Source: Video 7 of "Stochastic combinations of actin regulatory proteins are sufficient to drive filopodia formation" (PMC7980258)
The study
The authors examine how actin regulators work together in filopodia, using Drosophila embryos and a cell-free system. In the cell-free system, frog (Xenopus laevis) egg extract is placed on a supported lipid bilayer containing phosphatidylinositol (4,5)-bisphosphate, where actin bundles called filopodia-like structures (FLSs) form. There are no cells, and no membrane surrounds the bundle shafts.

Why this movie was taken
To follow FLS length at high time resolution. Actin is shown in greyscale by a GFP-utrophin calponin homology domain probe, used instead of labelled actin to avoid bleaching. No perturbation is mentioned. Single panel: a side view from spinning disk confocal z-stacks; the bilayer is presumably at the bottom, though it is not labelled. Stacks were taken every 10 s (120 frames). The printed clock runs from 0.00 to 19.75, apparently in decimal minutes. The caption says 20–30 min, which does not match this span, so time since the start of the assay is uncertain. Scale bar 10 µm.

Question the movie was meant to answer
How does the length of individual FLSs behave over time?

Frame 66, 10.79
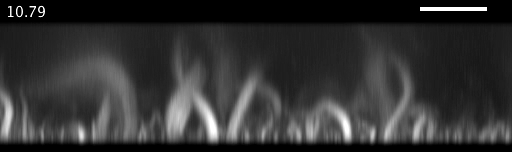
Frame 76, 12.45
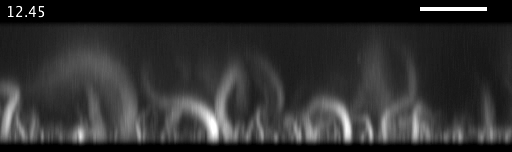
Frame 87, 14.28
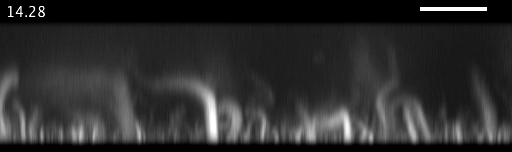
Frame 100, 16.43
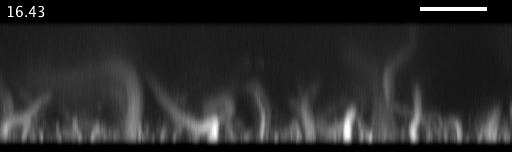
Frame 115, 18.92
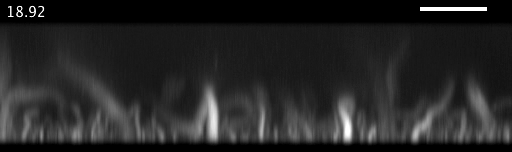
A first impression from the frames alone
One FLS repeatedly hinges over and then raises a new upright segment from the same base. Seen: the shaft arches over by about 11-12 min, raises a bright upright stretch by frames 79-87, topples in frames 89-96, raises another in frames 99-115, then pivots again by frame 120. The base hardly moves sideways. New actin leaves close to perpendicular to the membrane even when the older shaft lies nearly parallel to it. Inference: the complex fixes growth direction, while a compliant hinge near the bilayer fails under drag or load, giving a growth-and-buckle cycle. Two topplings plus an earlier arching are too few to claim a period. Height would oscillate in this cycle although polymer is still being added.

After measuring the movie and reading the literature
Toppled actin bundle regrows upright from its base
In frog egg extract, one actin bundle rooted on an artificial membrane fell over without detaching and then raised a new upright stretch from the same spot, so its height dropped while most of its fallen shaft was still there.

The tests that would settle the mechanism cannot be run here: there is no bleach mark, no depth, and no change of fascin or viscosity. What follows concerns one bundle and one fully testable event.

Filopodia-like structures are actin bundles that grow from protein complexes on a supported membrane, with new actin added at the membrane end. In Video 7 one bright bundle keeps its foot within 0.75 µm over frames 44-120. Above the foot the shaft arches over until about frame 70, is upright at the base by 84, falls between 87 and 94, is upright again from about 99, and begins to lean at 117-120. The upright stretch lengthens at 1.5-1.75 and then 1.2-1.3 µm/min. Angles at frames 94-100 are approximate, since the orientation signal is weak while the shaft lies on its foot.

The second regrowth is informative. The fallen shaft is lifted only near its join with the upright part; further along it stays or sinks. This fits insertion of new bundle at the foot and not simple straightening. Three measurements temper it. The join rises more slowly than the upright top. The visible contour does not increase (14.6 to 13.5 µm, frames 96-100), so net growth is unproven and the far end may be fading or shortening. A second bundle hidden in depth is not excluded. The first regrowth could be straightening.

The observation is confirmed; the interpretation is partly supported. A fixed growth direction, a weak hinge and the load are untested, the base itself leans during falls, and no period exists in one full topple. Base swings of 20° or more occur in 5 of 6 other shafts. An upright stretch under a bent shaft was seen by eye in 2 of 6, but the kymograph rates did not confirm regrowth at x=347, and x=388 was not measured that way.

The passages read in the paper do not describe toppling; they call the movie growth and shrinkage. Lengths come from tracing upward plane by plane. A stand-in tracer records this topple as 6.5-9.4 µm/min of shrinkage although 13-15 µm of shaft is still visible. The stand-in is unstable and ran on a projection, so an effect on the published velocities is a question for the original stacks.

The nearest paper opened shows surface-attached growing bundles buckling and looping with both ends held. What remains as new is a free-ended bundle that falls and shows a new upright stretch from the same root. The founding FLS paper could not be opened, and Figs 3, 4 and S5 were not viewed.

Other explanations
1. A different bundle at a base hidden in depth (about 15%). FOR: projection; a separate peak at x 225-236 is present at most times to frame 96 and gone by 104. AGAINST: the bright peak at x=214 is continuous and the old shaft's near end rises with the upright.
2. Straightening or elastic swing-back (about 10% for regrowth 2, about 40% for regrowth 1, where it was not separable). AGAINST for regrowth 2: distal shaft does not rise. FOR as a process: x=347 swings from +26° to -26° as a leaning rod.
3. Common flow or stage motion. AGAINST: base pattern fixed, tilt-rate correlations of five shafts inconsistent. COUNTER-EVIDENCE: two pairs reach 0.49 and -0.54, so local flow or rotation is not excluded.
4. Contact with neighbours as the load (about 50%, untested). FOR: A crosses the bundle at x about 175 (frames 62-72) and lies beside B's hook (86-93) in projection. Depth contact cannot be checked.
5. Real shortening. Not excluded as a partial contribution: visible contour falls from 15.0 to 13.6 µm (frames 88-92), and to 13.5 by 100. It cannot explain a 5.5 µm height loss with 13-15 µm still visible.

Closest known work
NEAREST OPENED: PMC3281059: bundles attached by growing barbed ends to WCA-coated nanofibres outgrow the comet tail and bend, buckle or loop. Same: surface-attached growing bundle that deforms. Differs: both ends held, Mg2+-bundled. LEFT AS NEW: a free-ended bundle on a flat bilayer falling and then showing an upright stretch from the same root that lifts the fallen shaft (one shaft, one tested event).
PMC7147113 (opened): same FLS assay; path length and straightness scored; no toppling in passages read.
PMC8960877 (opened): cell filopodia sweep, twist and buckle inside membrane, with actin-myosin modelling.
PMC11006392 (opened): mentions FLSs only.
Lee et al. 2010 (PMC2982780): could not be opened and may show this.
PMC3369929 (abstract only): filopodia pivoting on dendritic cells.

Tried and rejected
Stage drift, repeated frames, saturation: not the cause.
Common flow: not supported overall, with two pairwise correlations of 0.49 and -0.54.
Repeat of the regrowth rate in neighbours: fixed-column kymographs gave only 0.1-0.2 µm/min at x=347 and x=413, which does not support a repeat. The z-trace in the same call rises at x=347 (2.1 to 4.2 µm, frames 45-57) and x=388 (2.1 to 5.4 µm, frames 69-81), but that tracer can jump, so the repeat is left as seen by eye in 2 of 6.
Tracer velocities from single frames: rejected, dominated by trace switching.
Structure-tensor angles at frames 94-100: low coherence, treated as approximate.
Periodicity: one full topple plus one arching and one truncated lean; rejected.

